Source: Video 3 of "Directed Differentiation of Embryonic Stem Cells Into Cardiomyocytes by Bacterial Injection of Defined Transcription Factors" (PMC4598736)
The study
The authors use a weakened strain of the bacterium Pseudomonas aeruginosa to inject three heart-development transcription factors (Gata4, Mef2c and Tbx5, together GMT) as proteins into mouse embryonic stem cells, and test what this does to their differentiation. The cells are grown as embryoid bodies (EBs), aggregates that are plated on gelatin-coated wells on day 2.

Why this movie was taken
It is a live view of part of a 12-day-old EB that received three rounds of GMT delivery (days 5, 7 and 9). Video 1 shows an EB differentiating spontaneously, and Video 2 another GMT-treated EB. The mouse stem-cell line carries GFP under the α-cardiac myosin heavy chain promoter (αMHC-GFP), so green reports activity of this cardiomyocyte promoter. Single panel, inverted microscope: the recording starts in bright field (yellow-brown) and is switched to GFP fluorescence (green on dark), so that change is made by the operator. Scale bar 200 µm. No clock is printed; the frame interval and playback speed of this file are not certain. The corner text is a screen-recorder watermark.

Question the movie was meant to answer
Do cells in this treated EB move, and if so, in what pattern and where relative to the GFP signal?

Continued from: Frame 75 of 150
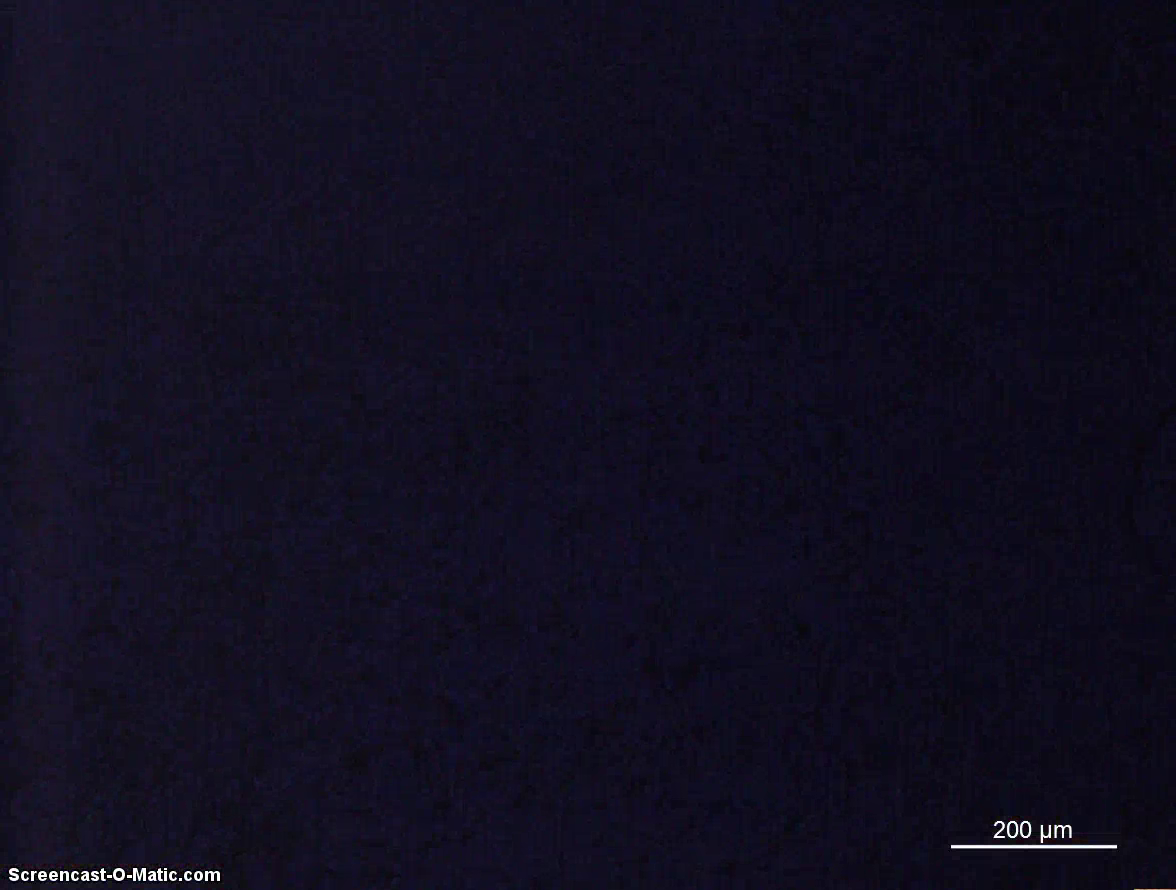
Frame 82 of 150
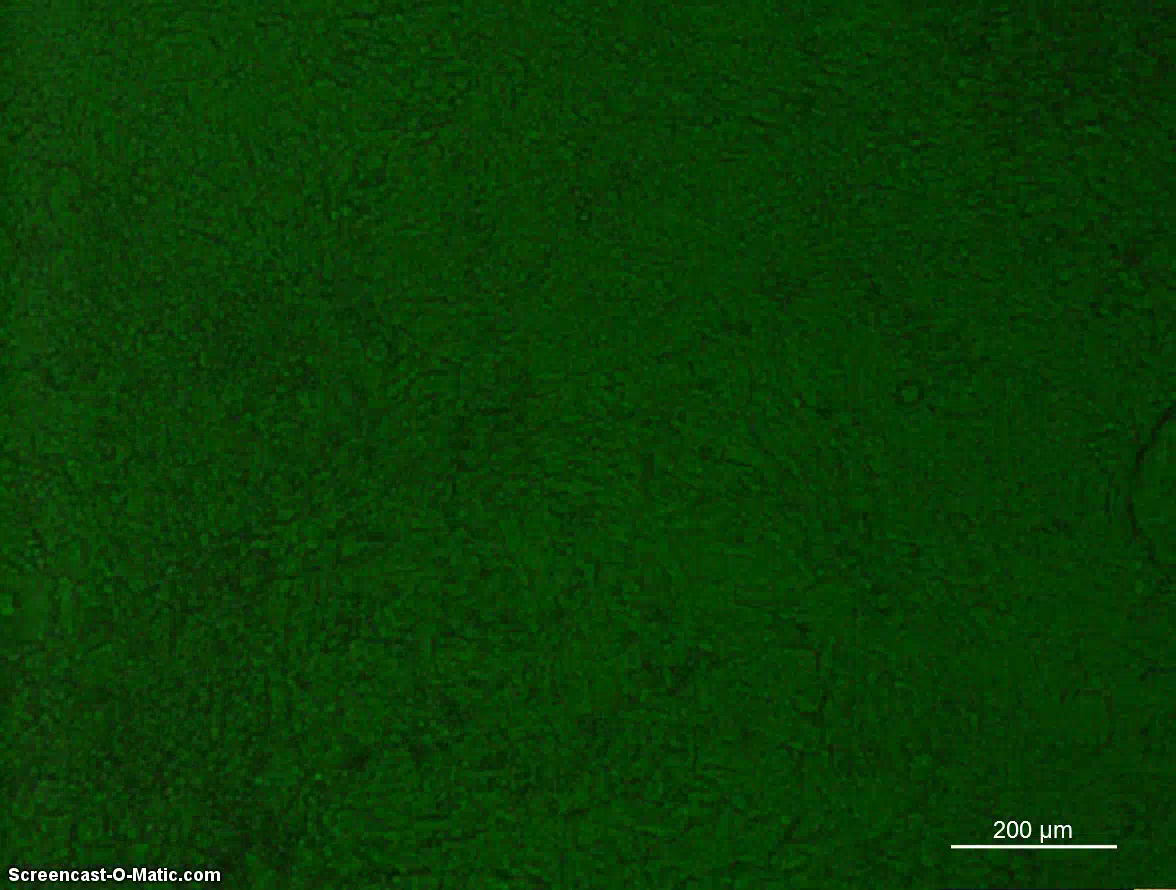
The embryoid body comes back into view with its architecture preserved, but no distinct group of cells yet stands out as having an active αMHC promoter. The tissue is dark through frame 79, then brightens from frame 80 to 82 across nearly the whole carpet. GFP synthesis and folding take far longer than such a jump, so this reflects the operator's change of light or the camera's adjustment, not promoter activation.

The carpet's diffuse signal probably combines background fluorescence, autofluorescence from molecules such as flavins, and perhaps leftover transmitted light, which would explain why cell outlines and a round cell, probably the refractile one, show through. Cardiomyocytes that have accumulated GFP should stand out above this haze as discrete cells or clusters. Weakly labelled ones could still be hidden in it.

The onset of the contraction expected around frames 75 to 78 was lost in the dark. At frame 80, cells toward the right edge may still be slightly displaced in the pattern left at the end of earlier beats, and less so by frame 82, which hints that this beat occurred; but the whole image is also sliding slightly, so this is weak evidence.

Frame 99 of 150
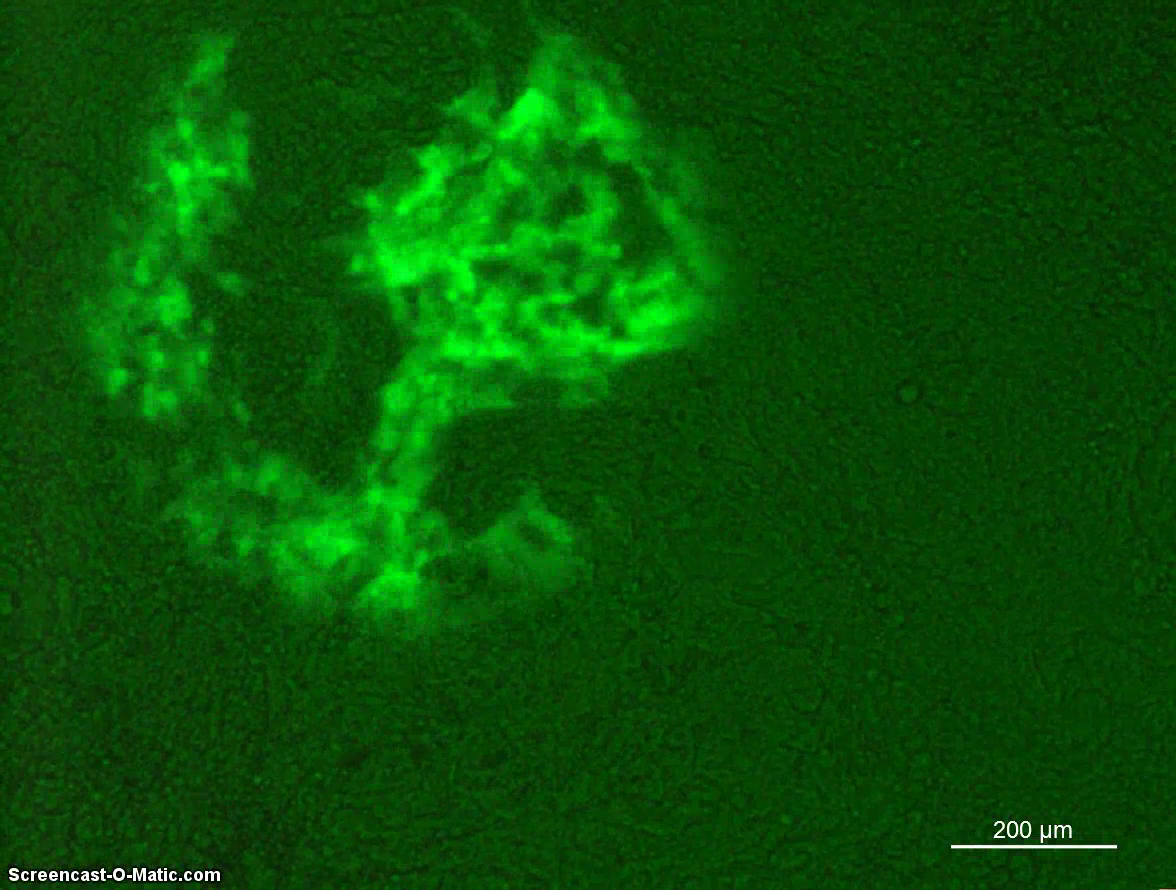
The embryoid body contains a large network of cells that have switched on the αMHC promoter, and these cells beat. A broad meshwork about 400 µm across joins a lower cluster through a narrow strand, and a strip of positive cells lies nearer the left edge. The network is only faintly outlined from about frame 87 to 94, then shines strongly at frame 95. That is far too fast for GFP synthesis and maturation; increased excitation or exposure has revealed protein the cells already held. Beyond the rounded limit of the bright area, signal cannot yet be judged.

The tissue rests from frame 87 to 93, the left side begins to move at frame 94, and from frame 95 to 97 the field is contracted in the same pattern as in bright field. Labelled cells at the meshwork's left flank and top are drawn inward by 5 to 6 µm. By frames 98 and 99 the left has recoiled and the right lags. This onset comes 36 frames after the one at frame 58, two cycles of about 18, so the pacemaker probably kept its pace through the operator's switch. Promoter activity and contraction thus coincide in the meshwork, as expected of cardiomyocytes.

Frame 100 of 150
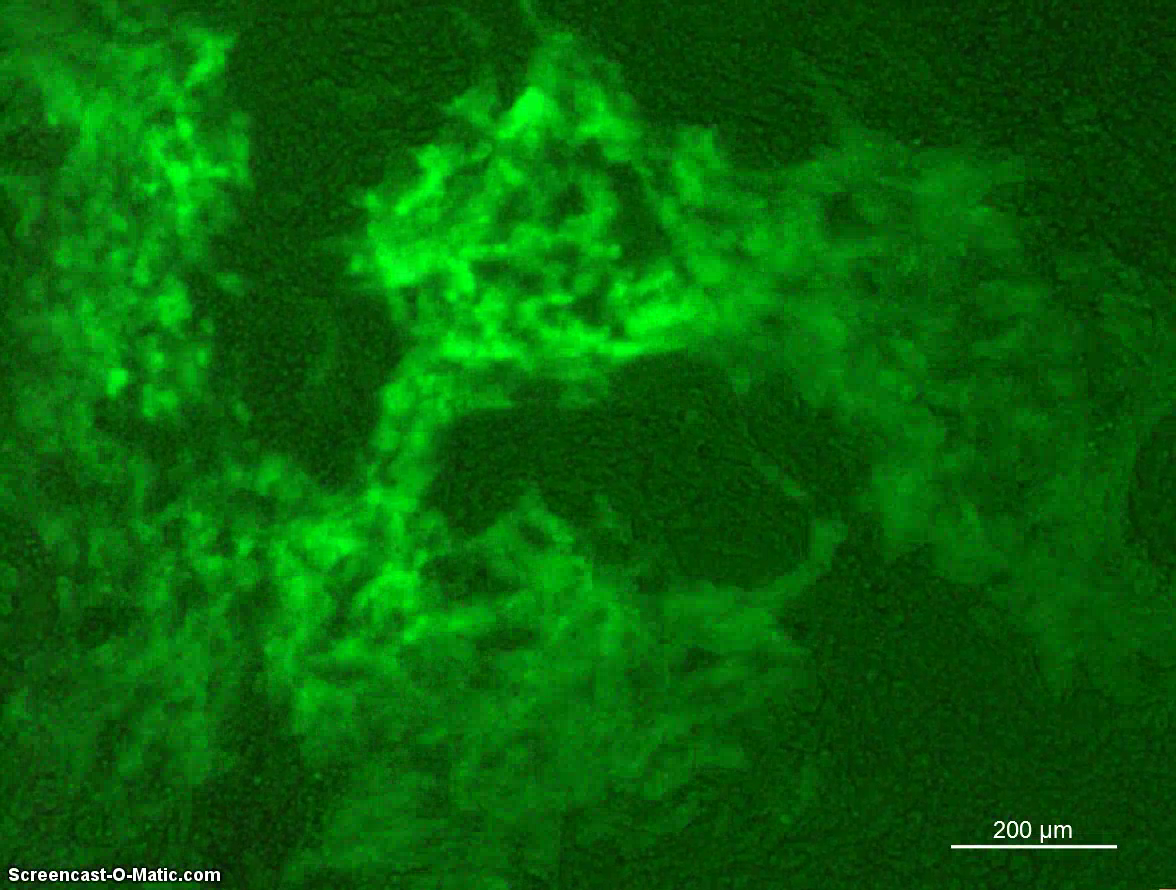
The αMHC reporter-positive tissue proves far more extensive than it seemed: cells carrying GFP now form branching sheets about 1.2 mm across, reaching both sides of the field. Their appearance within one frame cannot be promoter activation, spread of cells or a calcium wave. The network seen at frame 99 ended along a roughly circular boundary and keeps its shape and brightness, so the operator probably widened the excitation area, although a delayed video refresh could contribute.

The newly visible cells are mostly dimmer, perhaps because they hold less GFP, form a thinner layer or receive less light. Sharply bounded dark areas, including an oval one enclosed by positive cells, persist; in each bright-field beat they were stretched while the tissue now seen to be labelled shrank, so they probably contain non-cardiac or low-expressing cells.

The lower-left tissue carries reporter signal too, which fits its part in the bright-field beats. The small displacement left over at frame 99 is gone by frame 100: the tissue completes its recoil and enters the rest phase.

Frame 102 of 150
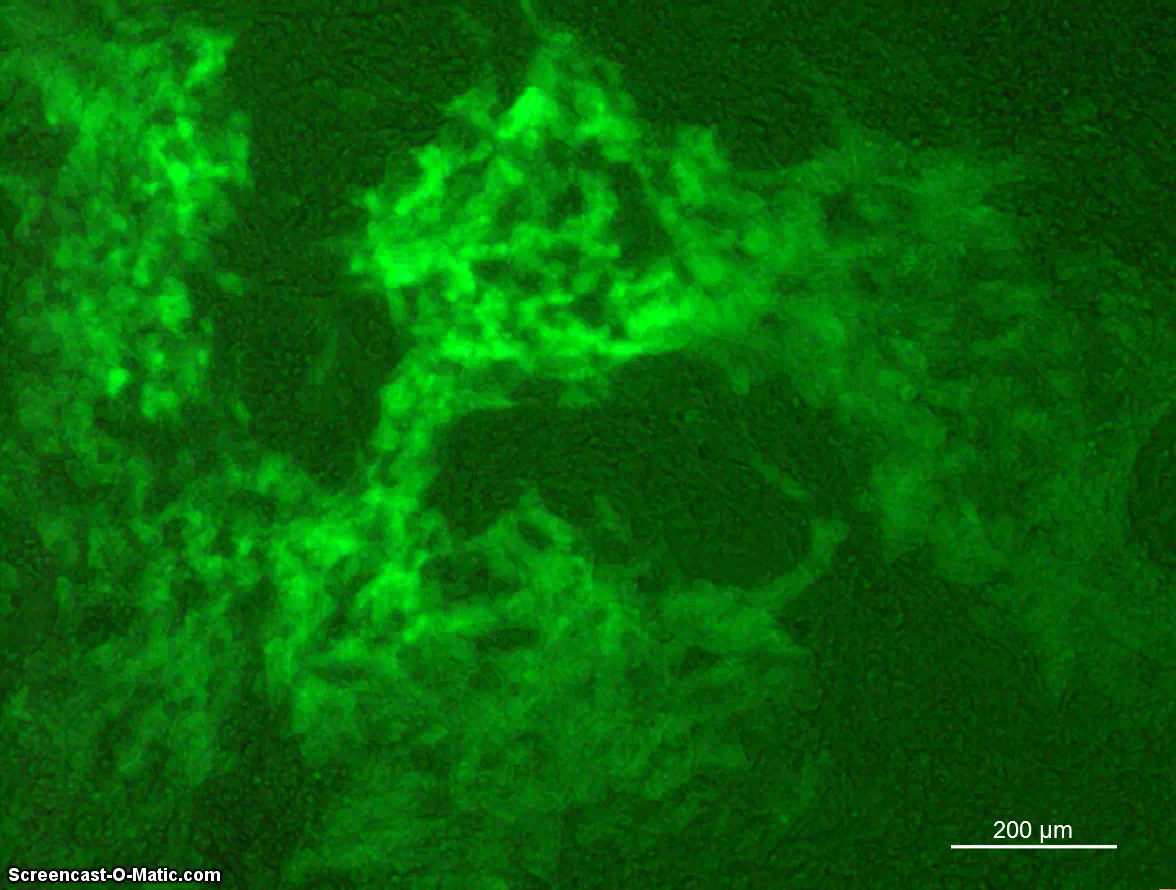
The αMHC reporter-positive cells show no clear contraction over these two frames. The narrow strand, its junction with the lower cluster and the small unlabelled gaps beside it keep their positions and shapes, with no coordinated shortening or rebound. Fine detail sharpens from frame 100 to 102 as the video refreshes, so this clearing should not be read as muscle relaxing.

The stillness fits the rest phase between beats, when calcium in the cell is low and few myosin heads pull on actin. It does not show that these cells are non-contractile, because two frames cover only a small part of the provisional 16 to 19 frame cycle. GFP brightness also stays nearly steady, as expected for a stable reporter that records accumulated promoter activity rather than each calcium rise. With the labelled cells now clear, the strand and the edges of the gaps make good landmarks: a beat should shift them briefly and then let them return.

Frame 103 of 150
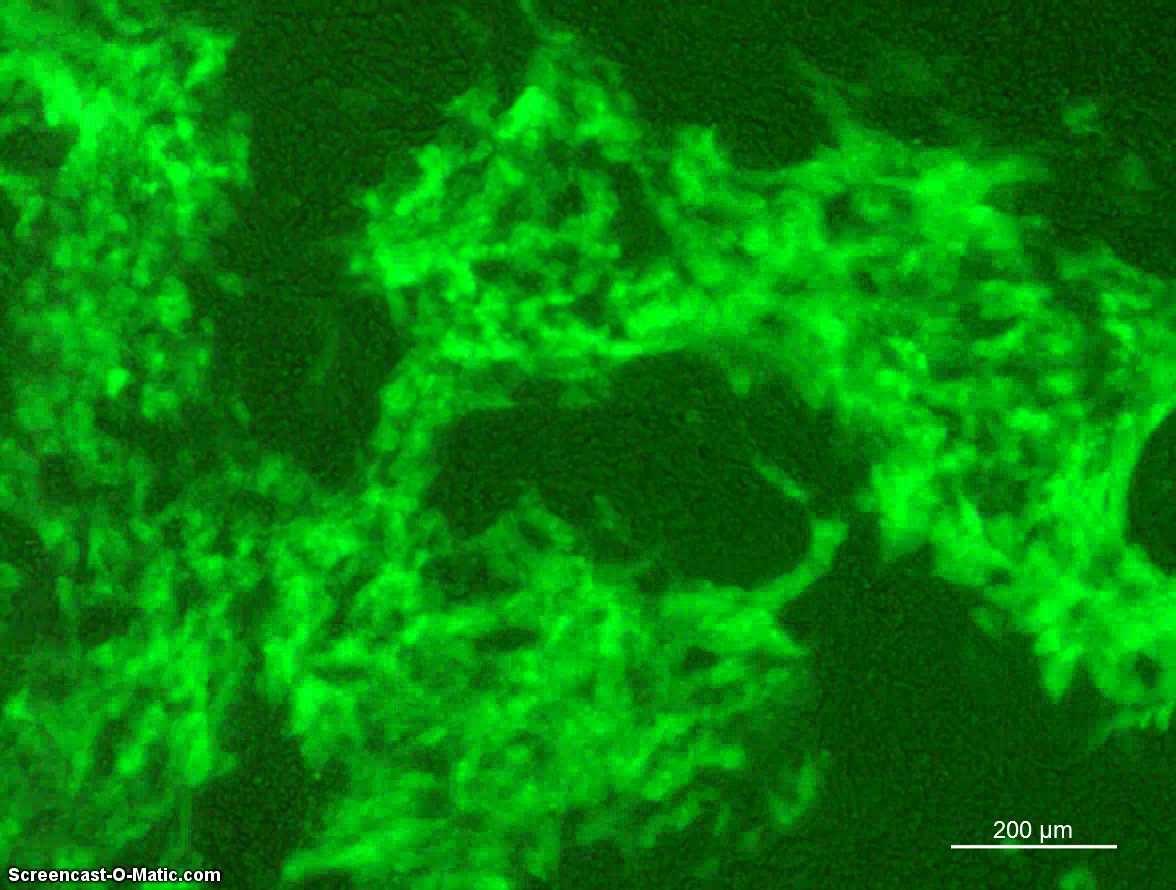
The αMHC reporter-positive tissue proves strongly labelled almost throughout, so cardiomyocytes probably make up much of this part of the embryoid body. Between frames 102 and 103 the peripheral sheets brighten to match the central meshwork, while the meshwork and strand hold their shape and do not brighten. GFP maturation takes many minutes, so wider, more even illumination has revealed protein already present; the outer cells looked dim mainly because they were underlit.

Individual positive cells and elongated bundles now stand out, including cells curving along the rim of a rounded unlabelled area at the right edge. Tension along that free border may align them, and their myofibrils would then probably pull along it. The large central unlabelled area still separates parts of the sheet, so any excitation passing between them may have to go around through bridges such as the strand.

Landmarks show no displacement, as expected in the rest phase after the beat that ended near frame 99.

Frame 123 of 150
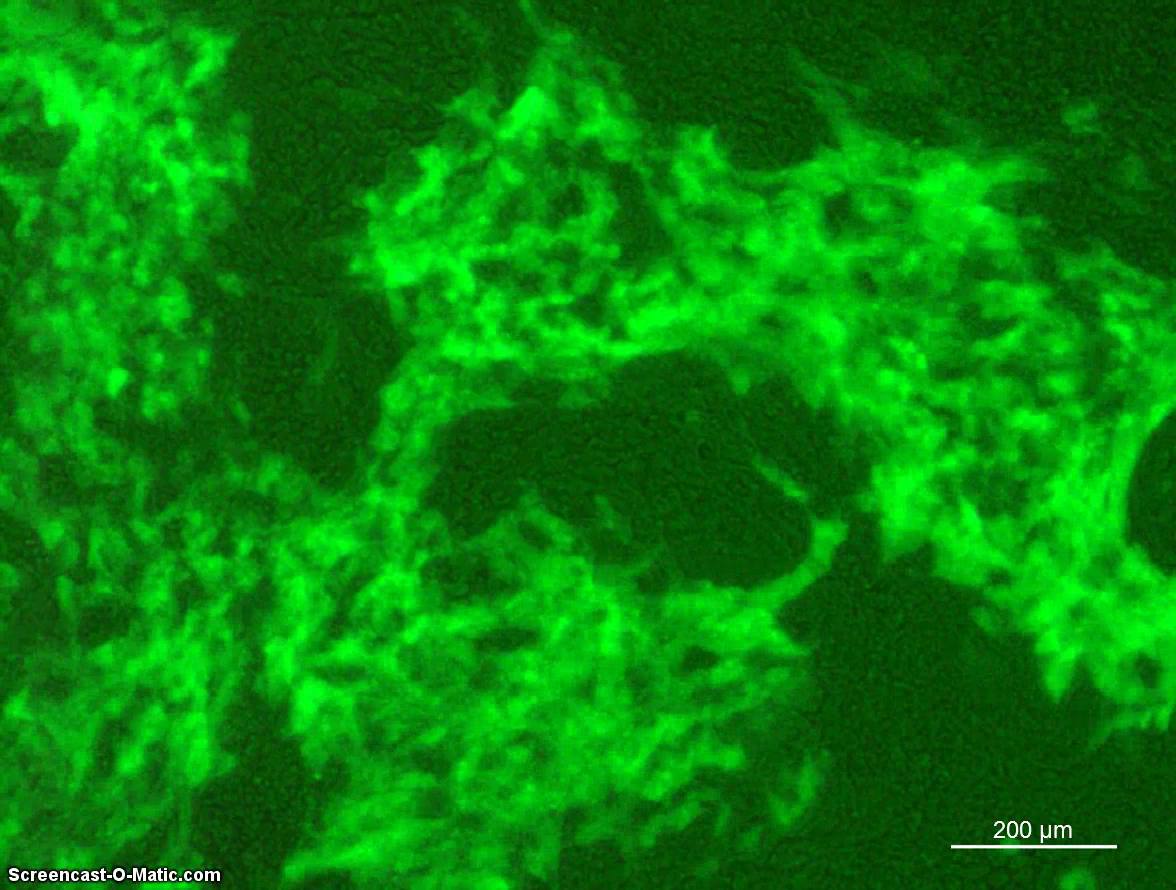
The αMHC reporter-positive tissue contracts once in this interval, and the beat spans the labelled sheets. Cells rest from frame 103 to 110. The upper part of the left strip moves first, by about 4 µm at frame 111, while the meshwork and the right are still at rest. By frame 113 the meshwork's left flank is drawn inward by about 5 µm and cells beside the rounded unlabelled rim slide about 7 µm, roughly along the rim. At frame 116 the left has recoiled and the rim cells are still displaced by about 4 µm; by frame 118 the sheet is back and it stays at rest to frame 123.

The onset falls 17 frames after the previous one, so the bright-field pace continues in fluorescence. The same left-to-right order in contraction and recoil fits excitation conducted through coupled cardiomyocytes from a pacemaker near or beyond the left edge. Labelled tissue shrinks by about 2% in area, while unlabelled areas are on average slightly stretched, so shortening is probably generated by the reporter-positive cells.

The narrow strand moves by only about 1 µm, so it is a poor landmark for the beat. GFP stays steady, as expected of a stable reporter, and the full return rules out crawling over this interval.

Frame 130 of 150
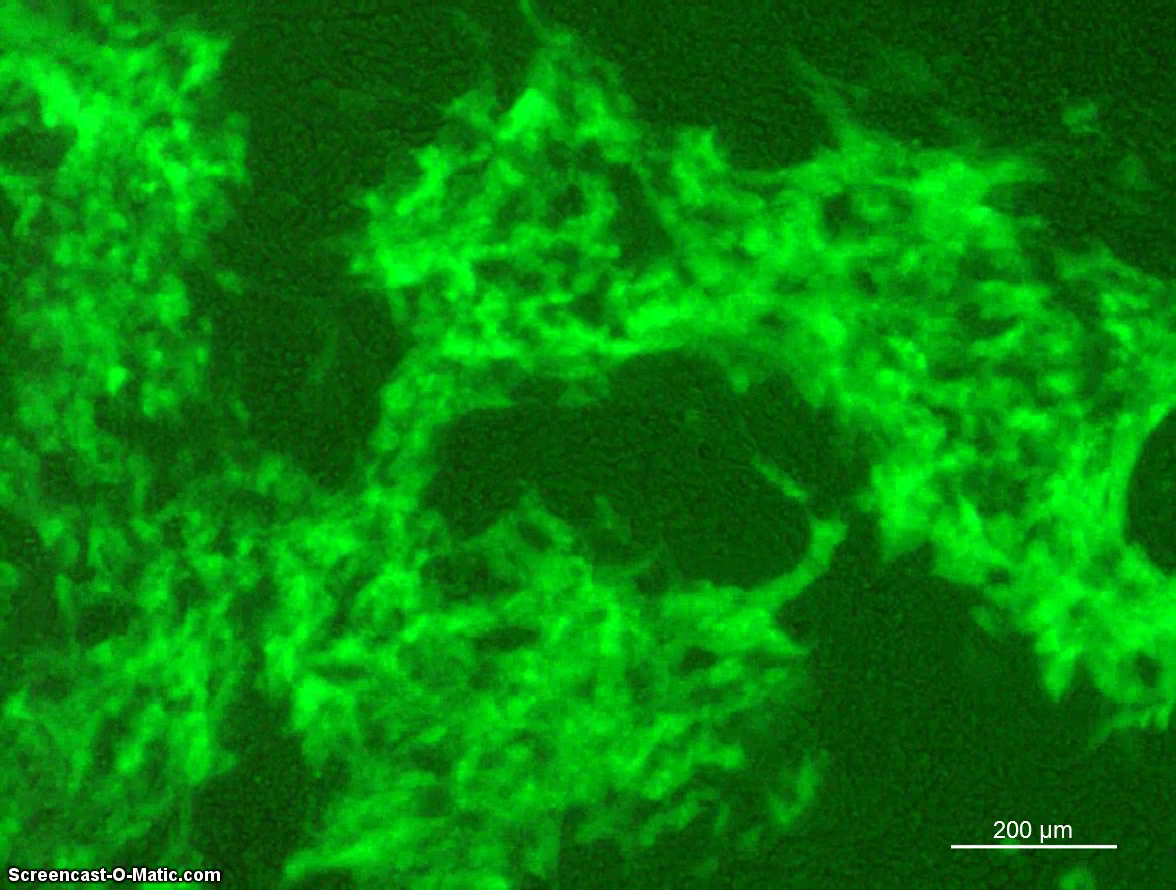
The αMHC reporter-positive cells rest from frame 123 to 128 and then begin another contraction. At frame 129 cells in the upper left strip are pulled 6 to 8 µm away from the unlabelled corridor, into the strip, and cells halfway down the strip move by almost 5 µm. The top of the meshwork has shifted by about 2 µm, and its left flank and the cells along the rounded rim by 1 µm or less. Frame 130 repeats this state.

The strip is therefore well into its contraction while the far side of the sheet has hardly started, the clearest sign so far that activation is not simultaneous. The onset comes 18 frames after the one at frame 111, on the established pace. The simplest account is that a pacemaker near or beyond the left edge fires and the action potential then passes through gap junctions, perhaps by way of the lower sheet and the strand, since the corridor carries no reporter-positive cells. A separate pacemaker in the strip that happens to fire first is possible but would have to keep the same lead every time. GFP brightness stays steady and says nothing about calcium cycling.

